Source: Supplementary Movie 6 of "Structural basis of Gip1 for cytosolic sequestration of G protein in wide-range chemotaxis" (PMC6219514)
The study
The authors examine the structure of Gip1, a Dictyostelium discoideum protein that binds heterotrimeric G proteins, and test how mutating it affects G protein location and the movement of cells in gradients of the chemoattractant cAMP.

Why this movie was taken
It is one of a set of four micropipette assays comparing gip1-null cells carrying vector alone, wild-type Gip1 or one of two Gip1 mutants. Here, developed gip1-null cells express Gip1-GFP-Flag lacking its C-terminal tail (ΔC-tail, residues 304-310 deleted). The cells sit on a glass-bottom dish, and a central micropipette, entering from the right, releases 100 µM cAMP under constant pressure. Single greyscale panel that looks like transmitted light; no fluorescence colour is visible. Cells appear as small bright and dark relief shapes. Images are shown at 1-min intervals for 120 min (120 frames). Scale bar 50 µm.

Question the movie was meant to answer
How do cells with this form of Gip1 move and distribute around the cAMP source over time, at different distances from the pipette tip?

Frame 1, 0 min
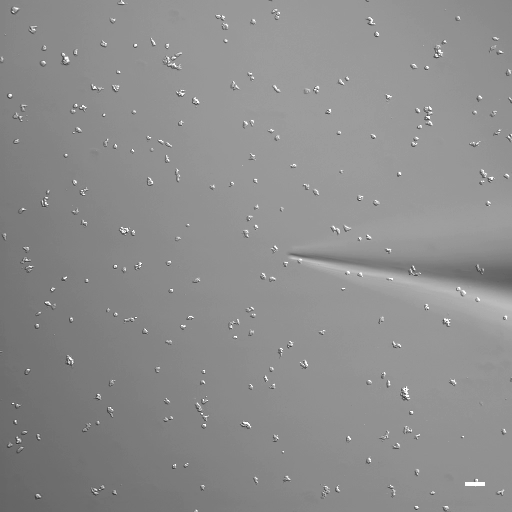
These are starved Dictyostelium amoebae, developed to the stage at which they hunt for cAMP. In such cells, cAMP binds the receptor cAR1, which activates the heterotrimeric G protein (Gα2βγ). Freed Gβγ drives Ras, PI3K and other pathways that build actin at the side facing the source, while myosin II contracts the rear. Earlier work showed that Gip1 binds G proteins and keeps a reserve in the cytosol, which moves to the membrane on stimulation. Cells lacking Gip1 chemotax poorly in steep, high-concentration gradients. Here the only Gip1 lacks its last seven residues, so the assay asks whether that tail is needed. The pipette sets up a gradient in which cells near the tip meet near-saturating cAMP and cells several hundred micrometres away meet far less, so one field tests many concentrations.

At this point the population has not organised around the source. Cells lie scattered across the roughly 1.3-mm field, singly or in small clumps, with only a few beside the tip. In the close-up many are compact and rounded; others are irregular or modestly elongated, but their long axes share no direction and no streams have formed. A still frame cannot show whether they are already moving or sensing cAMP.

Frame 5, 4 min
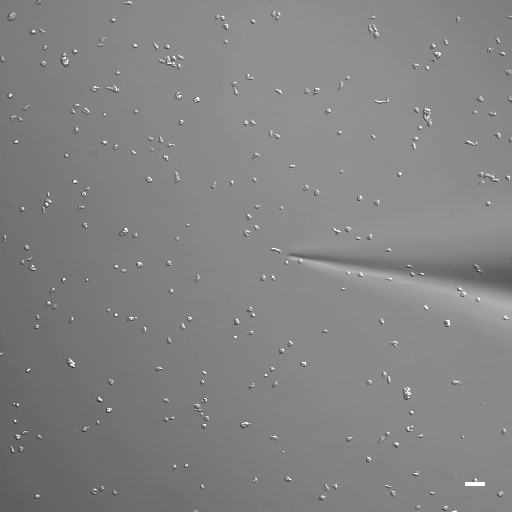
The amoebae are alive and reshaping their cortex, but they have not yet turned this activity into movement toward the cAMP. Over four minutes most single cells stay within about a cell length of where they began, switching between rounded and irregular outlines. Developed wild-type cells often crawl around 10 µm per minute, so this is little travel. Contacts change more: a clump beside the pipette shaft breaks into separate cells and one at the upper right loosens, while others stay packed.

Just ahead of the tip, a cell (or two end to end) has stretched with one end toward the source, but elongated cells elsewhere point in various directions, so this is only a hint of polarisation.

cAMP should diffuse 100 µm within seconds but need minutes to cover several hundred, so distant cells may only now be meeting a stable gradient. Nearby cells may be adapting to the initial rise, or be poorly able to read high cAMP without the Gip1 tail; this interval cannot separate these.

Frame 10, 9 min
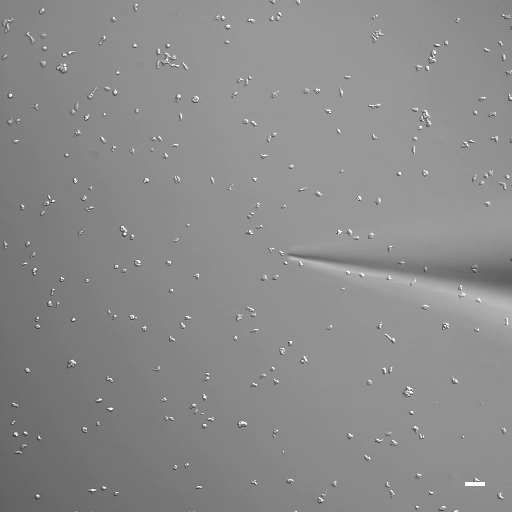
More amoebae are now breaking symmetry into a front and a rear, but the gradient does not yet set a common direction. Several cells far from the tip, mostly in the upper field, have become slender, and clumps there have loosened into separate cells. Their long axes still vary: some point roughly toward the source, others across it. Cells lower left mostly stay compact and shuffle in place, and none have gathered at the tip.

The stretched body ahead of the tip now appears as two separate cells, the nearer almost touching it, so its earlier shape is weak evidence of one polarised cell.

Elongation probably means Ras-driven actin assembly and myosin contraction are settling at opposite ends. Actin-driven polarity can arise without G proteins (Gβ-null cells still crawl), so this does not show that ΔC-tail Gip1 supports sensing. The initial cAMP cringe usually passes within a minute or two, so slow gradient build-up at distance or recovery from plating are likelier reasons for the delay.

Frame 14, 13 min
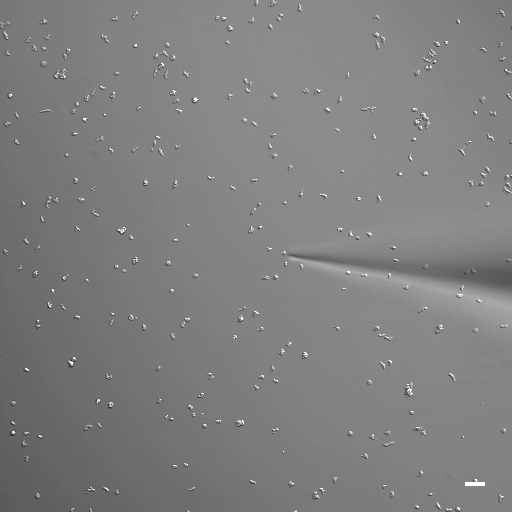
The amoebae keep pushing out protrusions, but few hold a front long enough to travel, so polarity is active without yet being steered. In the lower-left field, one elongated cell lies crosswise at 10 min and nearly upright by 13 min, having barely moved; another ends with several projections at once. Most cells there stay within about a cell length of where they began. This weakens my earlier suggestion that front and rear were settling at opposite ends.

Probably, patches of Ras activity and actin assembly arise and compete around the cortex without a strong enough bias from cAMP to favour one side. Upper-field clumps continue to loosen, but the freed cells do not head jointly toward the source.

Cells beside the tip remain mostly compact and nearly stationary, as expected if ΔC-tail Gip1 cannot support sensing in high cAMP. Yet rounded, immobile cells also persist far away, so poor motility or incomplete development in some cells could explain this too.

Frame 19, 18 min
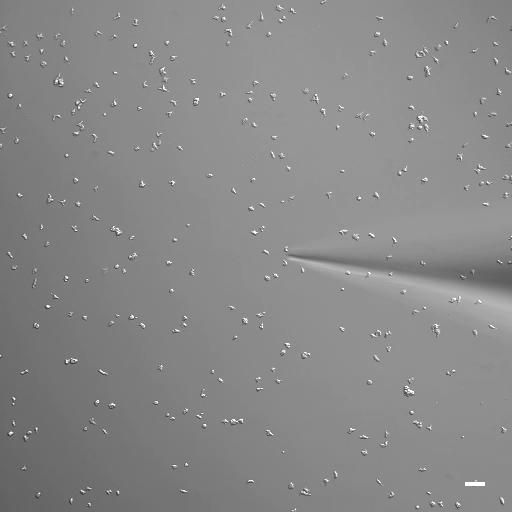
A weak guidance bias may be appearing in part of the population, while most amoebae still protrude without a shared heading. A few cells far from the tip, above it and toward the right edge, crawl roughly 20-30 µm closer to the source, about 4-6 µm per minute. Others sidestep or stay put. Cells in the lower-left field still show no common direction: a tight pair or trio there pivots from upright to lying sideways without leaving its spot, and a neighbouring clump opens into a short row as another cell joins it.

Cells beside the tip have moved only about ten micrometres, in differing directions, and none has gathered there.

Distant cells perhaps still have enough unoccupied cAR1 and available G protein to compare their two sides, whereas cells near the tip, short of functional Gip1, cannot. That is a guess: the biased cells are few, similarly distant lower-left cells do not follow, and random crawling could give the same displacements over five minutes.

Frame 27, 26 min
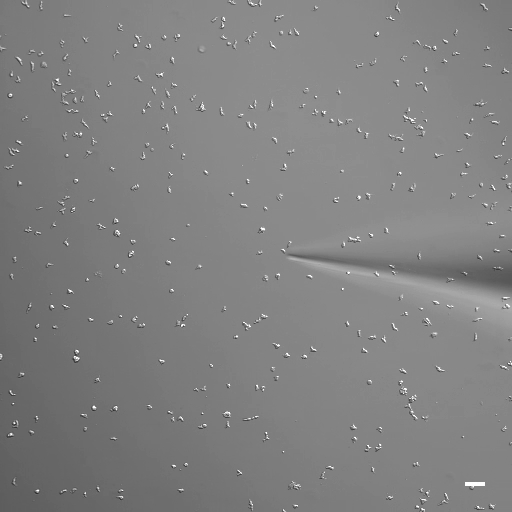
Guidance is becoming clearer among the distant amoebae, strengthening the weak bias I noted earlier. Above the tip and shaft, many cells are now elongated, and several groups have shifted roughly 30-40 µm toward the source, about 4-5 µm per minute. The clump above the shaft disperses, and the one below it to the right opens into a loose file extending roughly toward and away from the pipette. That file could reflect cells following cAMP released by their neighbours, as in normal streaming, or simply adhesive contacts.

Near the tip the response stays poor: one cell moves up against the opening, another drifts away, and nearby cells mostly shuffle. Lower-left cells still pivot or regroup without a common heading. This fits G protein signalling being sufficient for shallow, low cAMP but poorly supported by ΔC-tail Gip1 near the source; the vector and wild-type movies are needed to test that.

Several round cells, near and far, have not moved at all, so part of the population is probably non-motile regardless of cAMP level.

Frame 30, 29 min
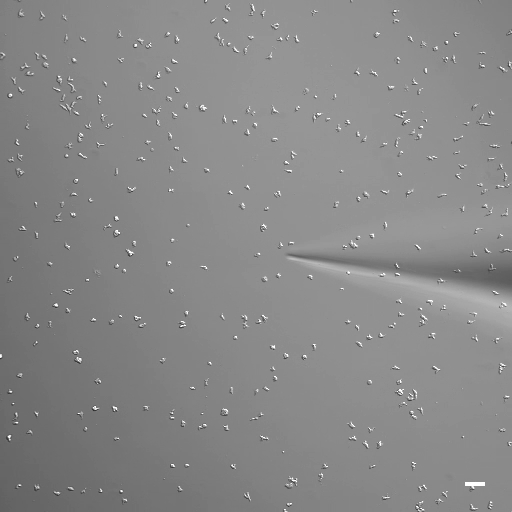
The amoebae flanking the outer pipette shaft, roughly 350-450 µm from the tip, now crawl persistently toward the source. Several cover about 15-27 µm, or 5-9 µm per minute, advancing in successive minutes rather than reversing. Such persistence suggests a biased cAMP signal is renewing actin assembly on the same side, so G protein signalling works at this distance despite ΔC-tail Gip1.

Closer in, the response remains weak. Cells just below the tip scarcely move, the small group above the shaft regroups in place, and the cell that had reached the opening backs away, its centre going from about 15 to 30 µm from the tip in three minutes. A cell at intermediate distance crosses the shaft's line instead of heading along it. Cells near the source therefore still have working motors but little steering, although some may be immobile anyway.

The loose file at lower right has bunched into clumps, so transient contact now explains it better than the streaming I suggested. Lower-left cells still lack a common heading.

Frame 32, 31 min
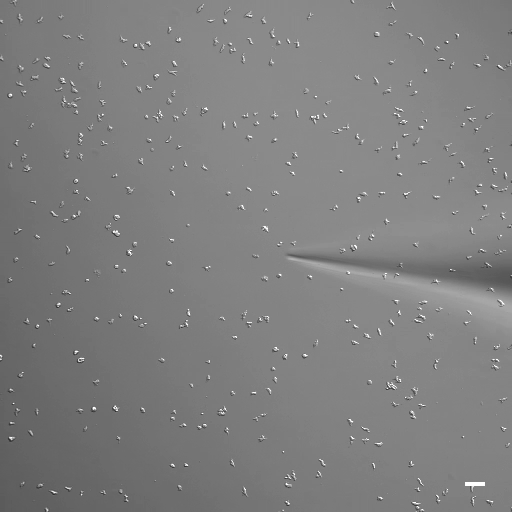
Directed crawling now spreads beyond the cells flanking the outer shaft, and the fastest amoebae reach near-normal speed. In the upper central field, roughly 500-550 µm from the tip, several slender cells advance about 15-20 µm toward the source in two minutes, or 8-10 µm per minute. Cells alongside the outer shaft gain a slower 12-16 µm. Below it, one small clump moves about 25 µm sourceward as a group, while two cells swing their long axes from crosswise to nearly upright and edge inward. Such turning suggests that cAMP is biasing where new actin fronts form, and that the actomyosin machinery itself works well.

Within about 150 µm of the tip, by contrast, several round cells have not moved, and the cell beside the opening slips slightly away. This fits failed sensing in high cAMP with ΔC-tail Gip1, although intrinsically immobile cells would look the same. Left-field cells, some no farther from the tip than the responders, still share no heading, so distance alone does not explain who responds.

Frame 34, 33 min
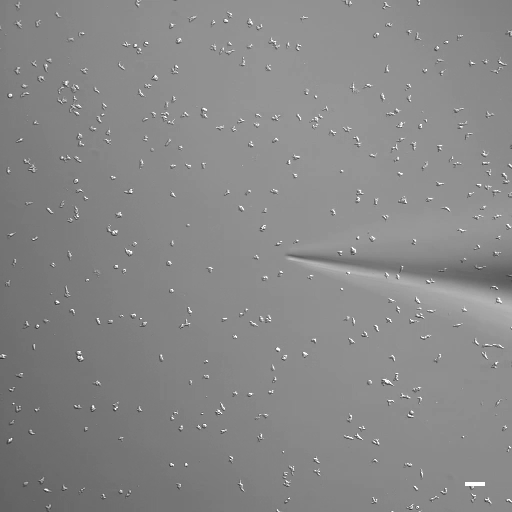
Steering and speed now appear graded with distance from the cAMP source. Along the outer shaft, about 400-500 µm from the tip, one amoeba swings its long axis to point inward and crawls about 27 µm in two minutes, while two neighbours cover roughly 18-22 µm. In the upper central field several cells advance 16-22 µm. A row of cells below the shaft, at roughly 250-320 µm, also heads inward but covers only 7-11 µm, and cells within about 100 µm scarcely move. These are few cells, but the trend fits front-rear contrast in G protein signalling fading as cAMP rises, probably because ΔC-tail Gip1 cannot sustain it there.

Far out at lower right, elongated cells line up end to end. Neighbour-to-neighbour cAMP relay could cause this, but an earlier file there dissolved, so chance contact remains possible. Left-field cells still shuffle or turn without a common heading.

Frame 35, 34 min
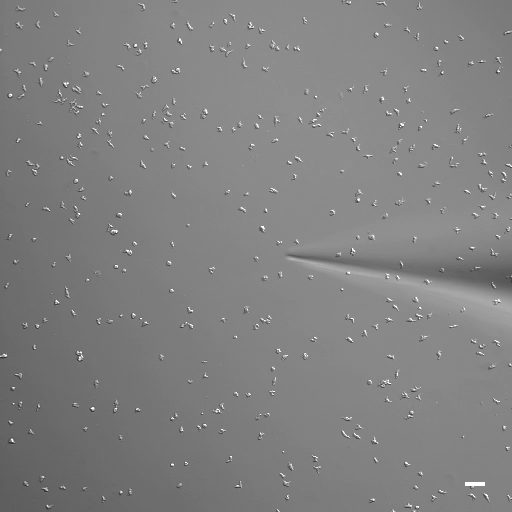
Distant amoebae keep steering toward the cAMP, apparently by repeatedly re-forming their fronts rather than gliding with a fixed one. Along the outer shaft, about 430-460 µm from the tip, a few cells advance roughly 11-15 µm in this minute. Farther up on that side, two cells swing from crosswise to nearly upright while shifting about 14 µm, partly sourceward. Others round up or fork: one elongated cell near the shaft becomes compact and stays in place, and a slender one splits its leading end and gains only about 8 µm. Such pauses are normal as actin protrusions compete, with cAMP probably biasing which survives.

The end-to-end cells at lower right have already separated into shorter bodies, so chance contact again explains them better than relay. Cells within about 100 µm of the tip barely move. At left, a few edge inward 7-10 µm while others retreat, so no shared heading is established. One minute is too short to test the distance trend.

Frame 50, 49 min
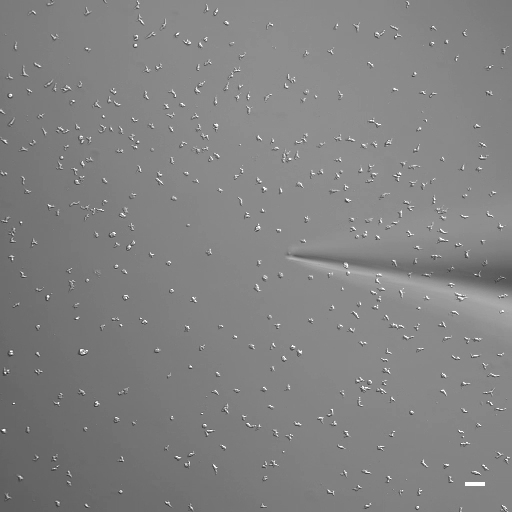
Distant amoebae now keep up chemotaxis long enough to redistribute the population, but they slow before reaching the source. Above the tip and shaft, the band of cells has shifted inward by roughly 80-110 µm in 15 min, or 5-7 µm per minute, and cells below the shaft also advance. They now collect loosely about 170-250 µm from the tip instead of converging on it. A pair about 200-220 µm away gains only some 30 µm, and two cells at about 120-150 µm drift mainly across the shaft's line. Those nearer cells can crawl but are poorly steered, which supports a guidance failure beyond simple immobility, although several round cells near the tip and far away remain fixed.

Probably, G protein activity saturates on all sides as cAMP rises. In other work, cells without Gip1 keep membrane G proteins but lose the cytosolic pool that is redistributed along steep gradients (PMC8369479), and losing the tail may have the same effect. Upper-left cells are now more elongated and seem to be shifting inward, so responsiveness is spreading there; lower-left cells still show little common heading.

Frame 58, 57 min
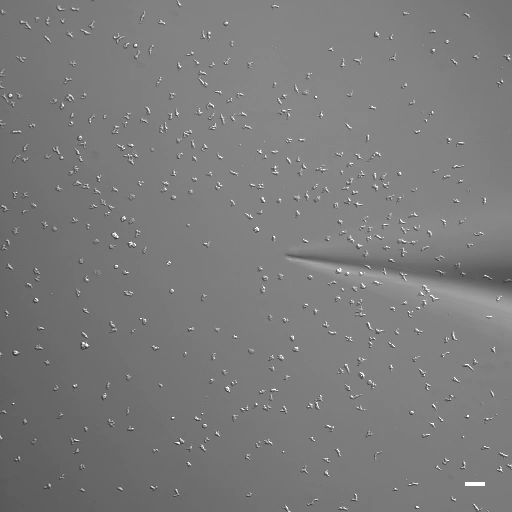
Distant amoebae are carrying their chemotaxis into stronger cAMP than before, so the loose ring I placed at 170-250 µm was not a fixed stopping distance. Above the shaft, the leading edge of the band advances from roughly 170 to about 110 µm from the tip in eight minutes, near 7 µm per minute, and cells just below the shaft close in by a similar amount or more. The outer right field thins as its cells move inward.

Recruitment also widens: upper central cells shift roughly 40-50 µm inward, and groups below the source in the lower central field, poorly oriented earlier, now edge upward toward it.

Several compact cells within about 70 µm of the tip remain almost fixed. ΔC-tail Gip1 cells can therefore steer closer in than I inferred, perhaps through slow adaptation to rising cAMP. Whether the arriving cells lose direction nearer the source will test the sensing defect better than these stationary residents, which may simply be immobile.

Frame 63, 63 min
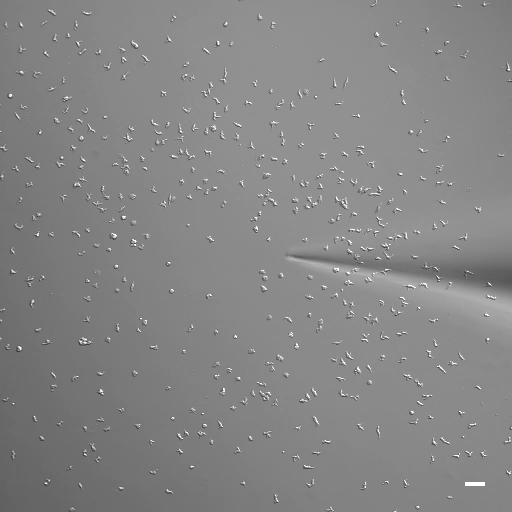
Chemotaxis is now weakening at the inner edge of the population while outer amoebae keep arriving, so cells pack together short of the cAMP source. Above the shaft, the leading cell gains only about 13 µm in six minutes, roughly 2 µm per minute against the roughly 7 I estimated earlier. It has not stopped crawling: it slides about as far across the gradient, along a circle some 100 µm from the tip, as it moves inward. Several cells about 120-150 µm above the tip hardly advance. Farther out in the upper central field, cells still seem to move inward some 30-40 µm, and groups in the lower central field edge about 20-30 µm toward the source.

This partly answers the test I set: an arriving cell that still crawls, but no longer straight inward, is losing its steering, which long-immobile residents cannot explain. Probably, high cAMP saturates G protein activity on all sides, and without its tail Gip1 cannot redistribute G proteins to restore a contrast between front and rear. One slowing leader is thin evidence. No cell has yet gathered at the tip.

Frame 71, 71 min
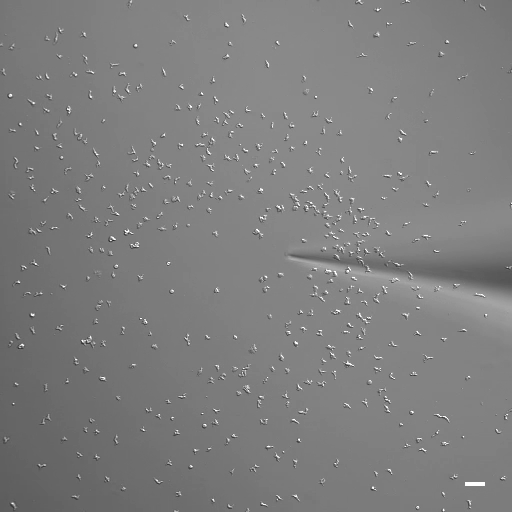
Arriving amoebae keep chemotaxing until they are about 110-135 µm from the source, and there they build up into a dense arc instead of converging. Above the tip and along the shaft, cells that were 150-250 µm out gain about 30-35 µm in eight minutes, near 4 µm per minute, and those farther out typically 40-60 µm, so the band behind the arc thickens. Steering fails mainly inside that: the few cells already 100-150 µm above the tip gain only about 10 µm. The leader I described at about 100 µm crawls sideways across the shaft without coming closer, and a cell that had been about 60 µm from the tip crawls outward to some 85 µm and joins a stationary one. Both are motile, so immobility does not explain them.

Open substrate separates the arc from the tip, so crowding is not blocking these cells. Many at the edge stay irregular and lobed, suggesting that actin protrusion continues while steering weakens. Probably, high cAMP leaves too little front-rear contrast in G protein signalling when Gip1 lacks its tail, though adhesion or cAMP released by neighbours could also hold cells together. The arc is incomplete: left of the tip, the space stays nearly empty.

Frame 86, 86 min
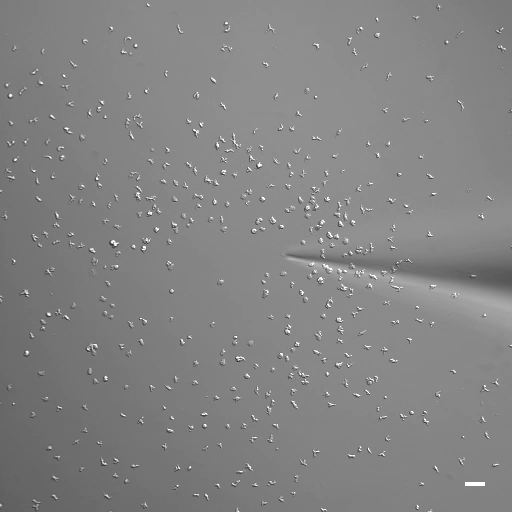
The amoebae lose guidance twice in this interval, once across the whole field and then more lastingly near the cAMP. Until about 76 min several arc cells push in from roughly 110-145 to 75-115 µm from the tip; from then on they hold or slip back, and none collects at the tip. Meanwhile, from about 73 to 79 min, cells beyond 200 µm slow from about 7.5 to 4.5 µm per minute and stop approaching almost entirely at 76-77 min, the outermost following a minute or two later. By 80 min they are crawling inward again at close to their old speed. Cells at such different distances pausing together suggests a change in the signal itself. A brief fall in pipette outflow would fit, since it could let near cells read the gradient while distant ones lose it; a cAMP pulse is another possibility.

From about 80 min, as the outer cells restart, many cells within roughly 100 µm of the tip turn from lobed to compact and rounded and stay so, as if they no longer sustain an actin front. Returning high cAMP acting on ΔC-tail cells is a probable cause, not a shown one. The dense arc also loosens into separated cells, so adhesion, which I offered for the pile-up, now looks less likely.

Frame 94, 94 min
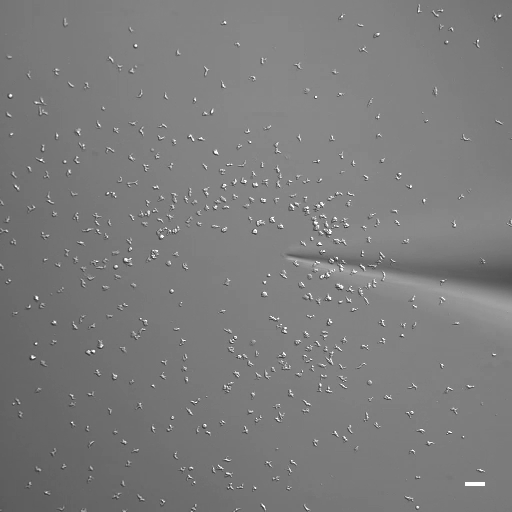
Outer amoebae chemotax vigorously again while those nearest the cAMP stay stalled, so the population tightens into a broader arc with an almost empty centre. In the upper central field, many cells move inward by roughly 35-55 µm in eight minutes and the fastest by about 65 µm, some 4-8 µm per minute. Left-field cells elongate and shift toward the source, though some clumps also slide sideways. Lower central cells close in more slowly. By contrast, several compact cells about 70-100 µm above the tip scarcely move, and only an occasional cell edges closer along the shaft.

Shape divides the same way. Cells several hundred micrometres out are lobed or slender, whereas most within about 100 µm of the tip are still rounded, so loss of polarity persists where cAMP should be highest. The vigour of the outer cells argues against a general loss of responsiveness with time.

The contrast with distance fits ΔC-tail Gip1 supporting G protein signalling in weaker cAMP but not near the source, though some stationary cells may be immobile.

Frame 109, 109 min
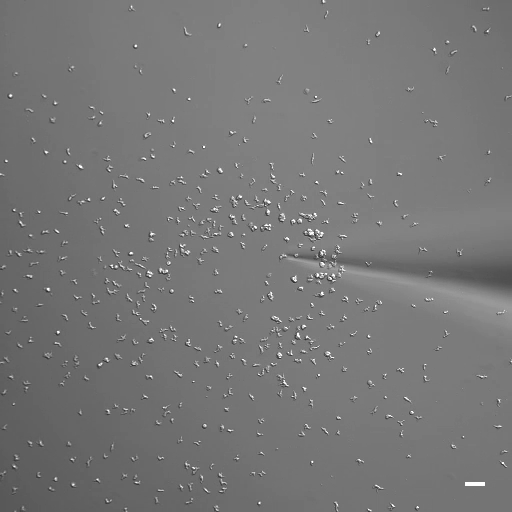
Outer amoebae keep reading the gradient and crawling inward, and the ring now tightens slowly from its inner side too, without closing on the cAMP source. The outer edge of the cells along the shaft draws in by about 100 µm in 15 min, near 7 µm per minute. Above the tip the inner edge moves from roughly 120-145 to 90-120 µm, about 2 µm per minute, and lower central cells gain some 30-50 µm, most remaining 140 µm out or farther. Ahead of the tip, the leading cells close from about 260-330 to 180-250 µm.

Reaching the source does not hold a cell there. One arrives from the shaft side at the opening by about 98 min, crawls past it and is some 60 µm beyond by 109 min, when a second has come up from below and another sits just behind the tip. Leaving the peak of cAMP is failed steering in a cell whose motors work.

The shaft arrivals pack into compact clumps about 85-115 µm from the tip, so I discounted adhesion too quickly: it may help hold stalled cells, although it does not explain the loose stalls elsewhere.

The empty zone is lopsided, extending some 170 µm ahead of the tip. Outflow probably carries concentrated cAMP forward, so cells there would lose steering farther out. This fits ΔC-tail Gip1 failing at high cAMP, though local concentration is not measured.

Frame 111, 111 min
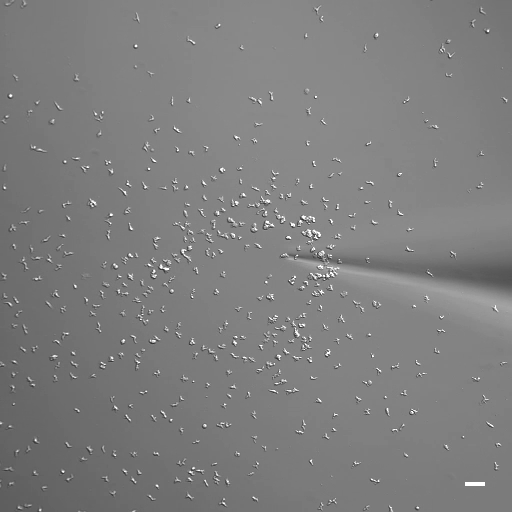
The split between steerable outer amoebae and stalled inner ones holds over these two minutes. Along the outer shaft and upper right, several cells crawl roughly 14-25 µm inward, and one slender cell covers about 30 µm, so front formation is still biased toward cAMP there. The compact clumps flanking the shaft stay in place, and the cell at the opening has only one neighbour, about 20 µm behind it along the shaft.

Closer in, cells still move but disagree on direction. The cell that passed the opening earlier crawls on from about 60 to 78 µm ahead of it, away from the source, while another farther out on the same side comes in from about 118 to 105 µm. That is poor steering in a motile cell, which immobility cannot explain. Farther ahead in the sparse zone, about 170 µm out, one cell advances roughly 16 µm toward the source while another beside it stays put, so the zone I attributed to outflow is not uniformly unreadable. Probably, without its tail Gip1 leaves G protein signalling marginal there, letting some cells hold a front briefly.

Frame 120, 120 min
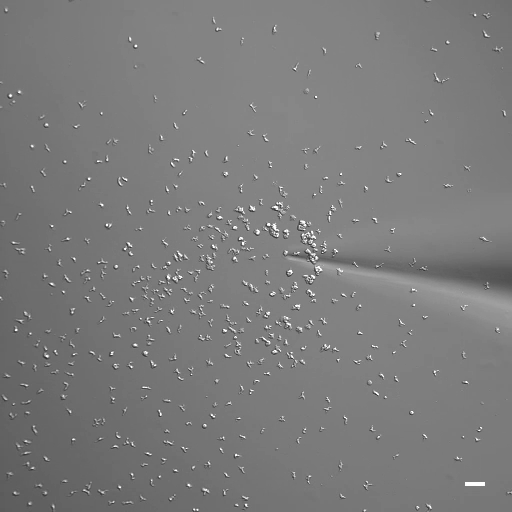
The amoebae end the assay still steering inward, but in a broad, loose aggregate rather than converged on the cAMP source. Ahead of the tip, the leading cells close from roughly 165-200 to 90-130 µm in nine minutes, near 8 µm per minute, and one comes within about 55 µm; the bulk of that group behind them gains a slower 30-40 µm. Below the tip the inner edge gains little. Clumps flanking the shaft creep about 10-35 µm, to some 70-90 µm out. The opening still holds just one cell, with another about 25 µm behind it.

The sparse zone ahead of the tip is therefore filling, so I was too firm in calling it a limit set by outflow. Slow adaptation could be restoring some front-rear contrast, or secreted phosphodiesterase or weaker pipette outflow could have lowered local cAMP; the movie cannot separate these.

Overall, ΔC-tail Gip1 cells crawl and orient well far out but steer poorly near the source. That fits a failure to redistribute G proteins in high cAMP, the role proposed for Gip1 in other work (PMC8369479), though attributing it to the missing tail needs the vector and wild-type movies.

